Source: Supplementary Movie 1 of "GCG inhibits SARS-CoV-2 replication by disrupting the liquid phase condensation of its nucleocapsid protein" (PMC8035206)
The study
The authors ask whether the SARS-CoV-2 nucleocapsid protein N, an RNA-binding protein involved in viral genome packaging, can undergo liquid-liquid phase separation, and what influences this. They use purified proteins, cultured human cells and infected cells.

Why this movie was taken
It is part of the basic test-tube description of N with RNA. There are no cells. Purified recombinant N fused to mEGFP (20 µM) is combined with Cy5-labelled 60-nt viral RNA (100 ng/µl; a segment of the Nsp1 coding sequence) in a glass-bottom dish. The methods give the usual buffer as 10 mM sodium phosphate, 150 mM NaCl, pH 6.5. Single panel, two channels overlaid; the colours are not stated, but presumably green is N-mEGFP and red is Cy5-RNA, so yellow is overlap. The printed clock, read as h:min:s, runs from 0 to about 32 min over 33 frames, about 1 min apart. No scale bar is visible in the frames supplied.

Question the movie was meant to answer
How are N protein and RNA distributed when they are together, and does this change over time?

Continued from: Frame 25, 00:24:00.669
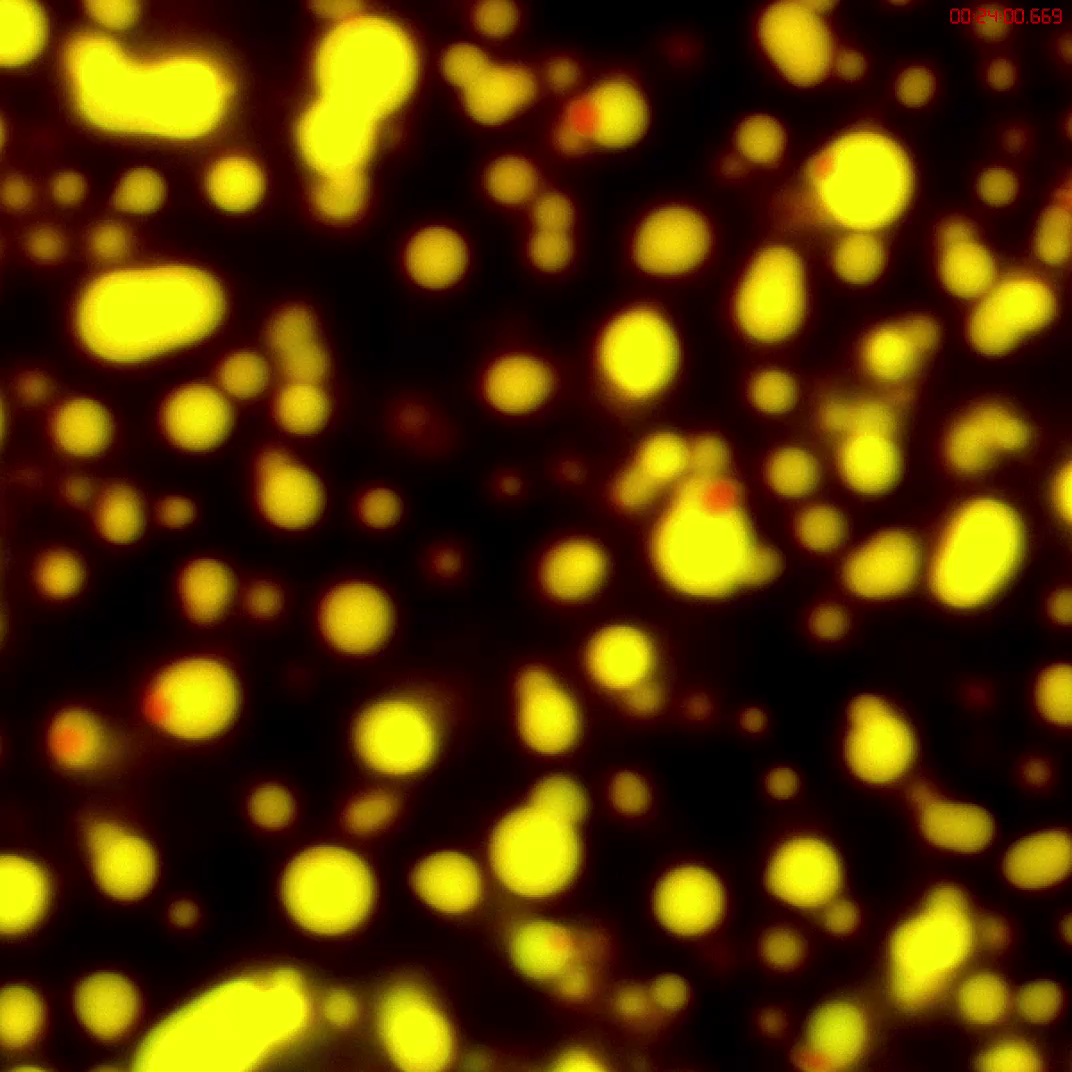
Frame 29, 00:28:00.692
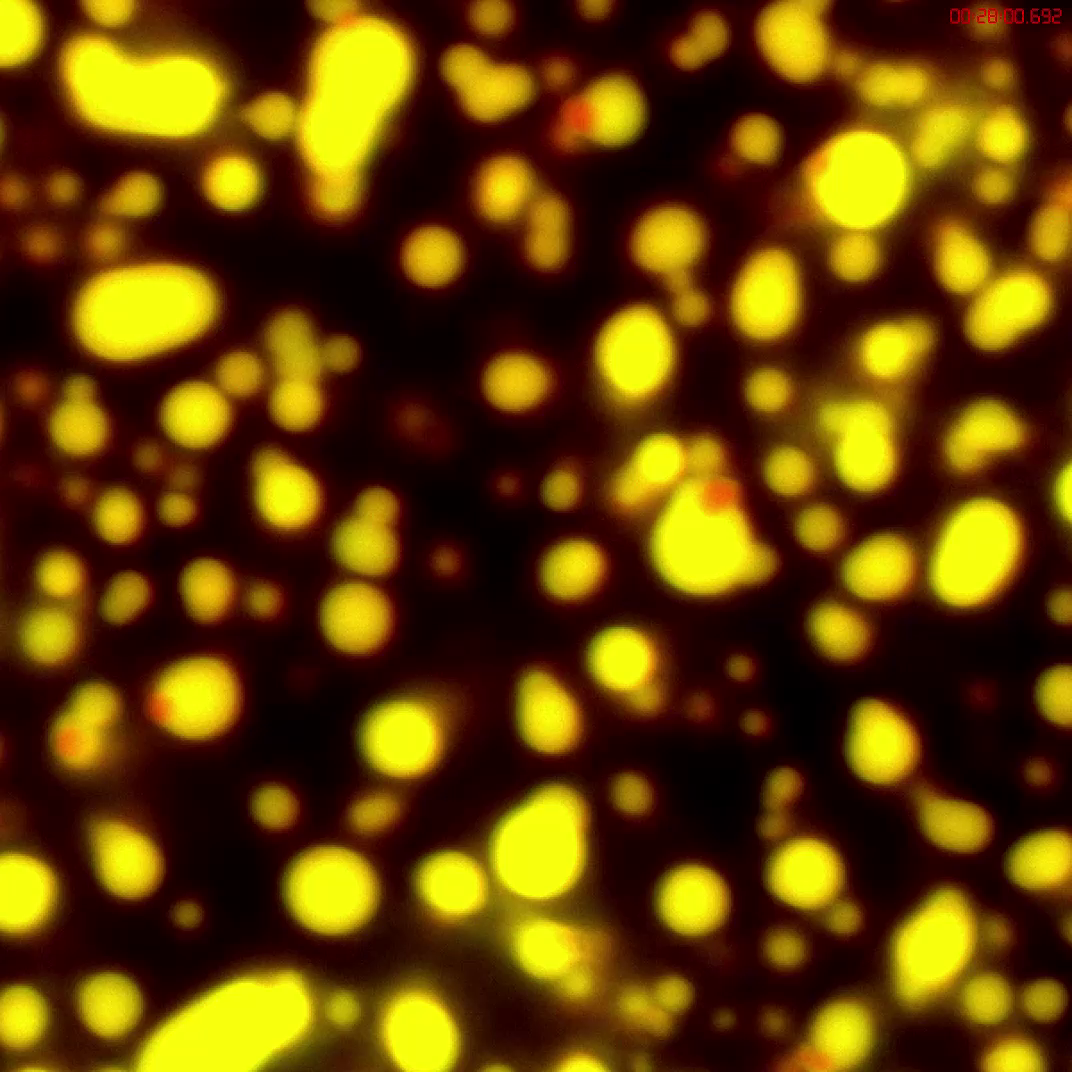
N-RNA condensates keep relaxing as viscous liquids, but at uneven rates. The biggest top condensate has lost most of its waist and become a rod, and the lobe on the large lower-central droplet has flowed into an egg shape. The small central pair that kept its boundary at 24 min now shares a neck, so its barrier was temporary. The droplet below the round upper-right condensate remains separate. The bent upper-left condensate smoothed its outline but is still nearly twice as long as wide, so size may not be the only brake; grip on the glass or a thicker interior probably contributes.

Delivery has not run down. On the left, one droplet first showed N and RNA offset as it landed, then both overlapped in a still oval; another wedged between two settled droplets by 26 min. A partly blurred cluster gathered at upper right, probably at several heights. N-poor patches persist even where new droplets touch them, still suggesting poor mixing.

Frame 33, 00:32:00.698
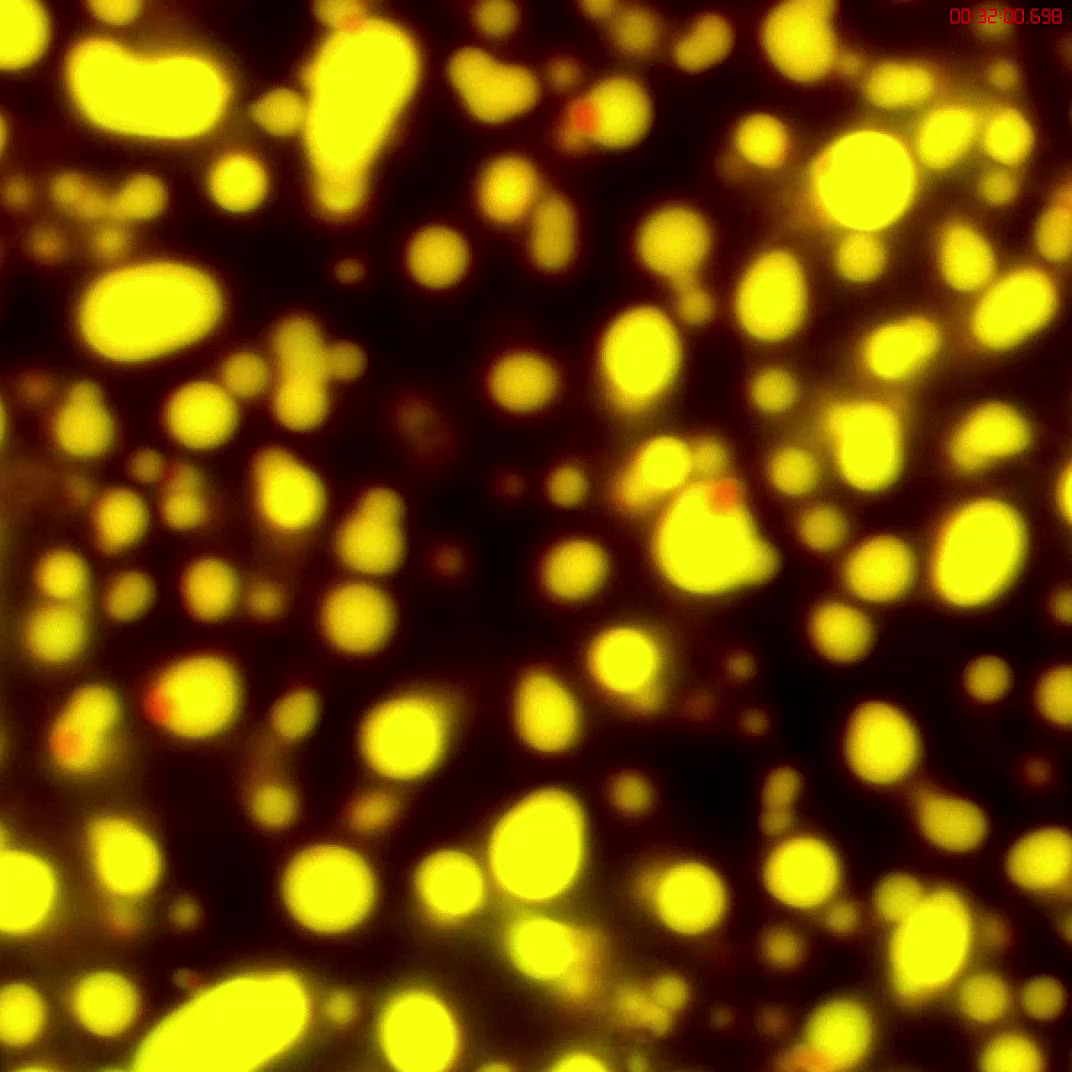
N-RNA condensates are still fluid enough to merge and reshape after 32 minutes, and the system has not reached a steady state. The large lower-central egg has smoothed toward an oval, a doublet at right has closed into another, and the lobed cluster below it has fused into one blocky body. The small central pair's neck has widened, yet the bent upper-left condensate and the tailed top rod have hardly changed, so grip on the glass or higher viscosity may be holding them.

Delivery continues: new droplets appear at left by 30 min and at lower right by 31 min, while much of the blurred upper-right cluster has sharpened into distinct ovals, as expected if perched droplets settle. Isolated droplets still barely grow.

Tagged N and RNA remain together, with no visible progressive unmixing, although saturation hides their ratio in the larger bodies. The mixture therefore sustains shared condensates without any cell component; whether it needs the RNA, or is helped by the tag, is not tested here. The N-poor patches remain the exception, probably aggregates or contaminants.

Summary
N dimers and RNA probably hold each other in a network of many weak, largely electrostatic contacts, which separates from solution as a dense liquid; in other work, high salt reduces N-RNA droplets [PMC7737613]. Shared N-RNA condensates exist at 0 min, so the movie shows growth and coarsening, not nucleation. Over 32 min, droplets crowd the imaged surface. Blurred glows that sharpen within about a minute show that many settle from above, some already joined in clusters. Isolated droplets widen by only about 5–25% between 8 and 32 min, and focus may account for part of that, so arrival and fusion dominate over growth from solution.

Fusion has two steps. Touching droplets wait for a variable time, then a neck opens: the lower-edge pair waited 3–4 min, until 8–9 min. Surface tension then rounds the joined body against viscosity. The central waisted condensate of 8 min is nearly round by 12 min, while the large pair at left loses its waist only by about 24 min and is still 1.5 times as long as wide at 32 min. Some shapes remain bent or lobed at 32 min, and new droplets are still arriving.

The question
N and RNA occupy the same condensates from 0 to 32 min. The solution between them looks dark at first, but the display cut-off, and later haze from crowded droplets, prevent a measure of what remains dissolved. Condensate number, size and shape change through settling and fusion, but N and RNA do not visibly separate within droplets; small N-poor patches (4–32 min) are the exception.

The movie answers clearly for co-localisation (0, 8 and 16 min) and for liquid-like coarsening (8–32 min). It answers only partly for composition. Large condensates seem to gain N relative to RNA between 0 and 8 min, but their RNA signal is near its display ceiling from the start, and unsaturated isolated droplets show no consistent shift. The movie alone cannot show whether RNA is required; at low salt, N can form droplets without it [PMC7737613]. In the paper's companion recordings, either folded domain alone, tagged and mixed with the same RNA, forms almost no droplets, so tag, one domain and RNA do not appear to be enough.

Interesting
First, the N-poor patches stay beside or inside the same droplets from 4 to 32 min. Their RNA-dye signal is no stronger than the condensate's, but N is largely missing, and the far-left droplet closes around one as a ring. They could be RNA aggregates that exclude N or fluorescent contaminants; their persistence is clear, their identity is not. Imaging RNA alone, filtering it beforehand, and bleaching the patches would test this.

Second, the wait before fusion varies independently of size. The large droplet below the top condensate joined it within about a minute around 20 min, yet a small droplet under the round upper-right condensate stays distinct from 16 to 32 min. Film drainage, contact height or a stiffened surface could explain it; I am fairly sure of the delay, not its cause. Confocal z-stacks and optical-trap fusion would separate these.

Third, rounding slows more than size predicts: from 12 to 16 min the left pair, about twice the radius of a small central doublet, relaxes about four times more slowly. Grip on the glass or a thickening interior could explain it; my confidence is moderate, because saturation and unequal partners blur the comparison. In the companion fusion recording a joined body is nearly oval after about a minute, and N–polyC droplets elsewhere round in about 90 s [PMC8553124], whereas long viral RNA gave N condensates that did not fuse. Repeating this on passivated glass, and bleaching droplets of different ages, would tell.

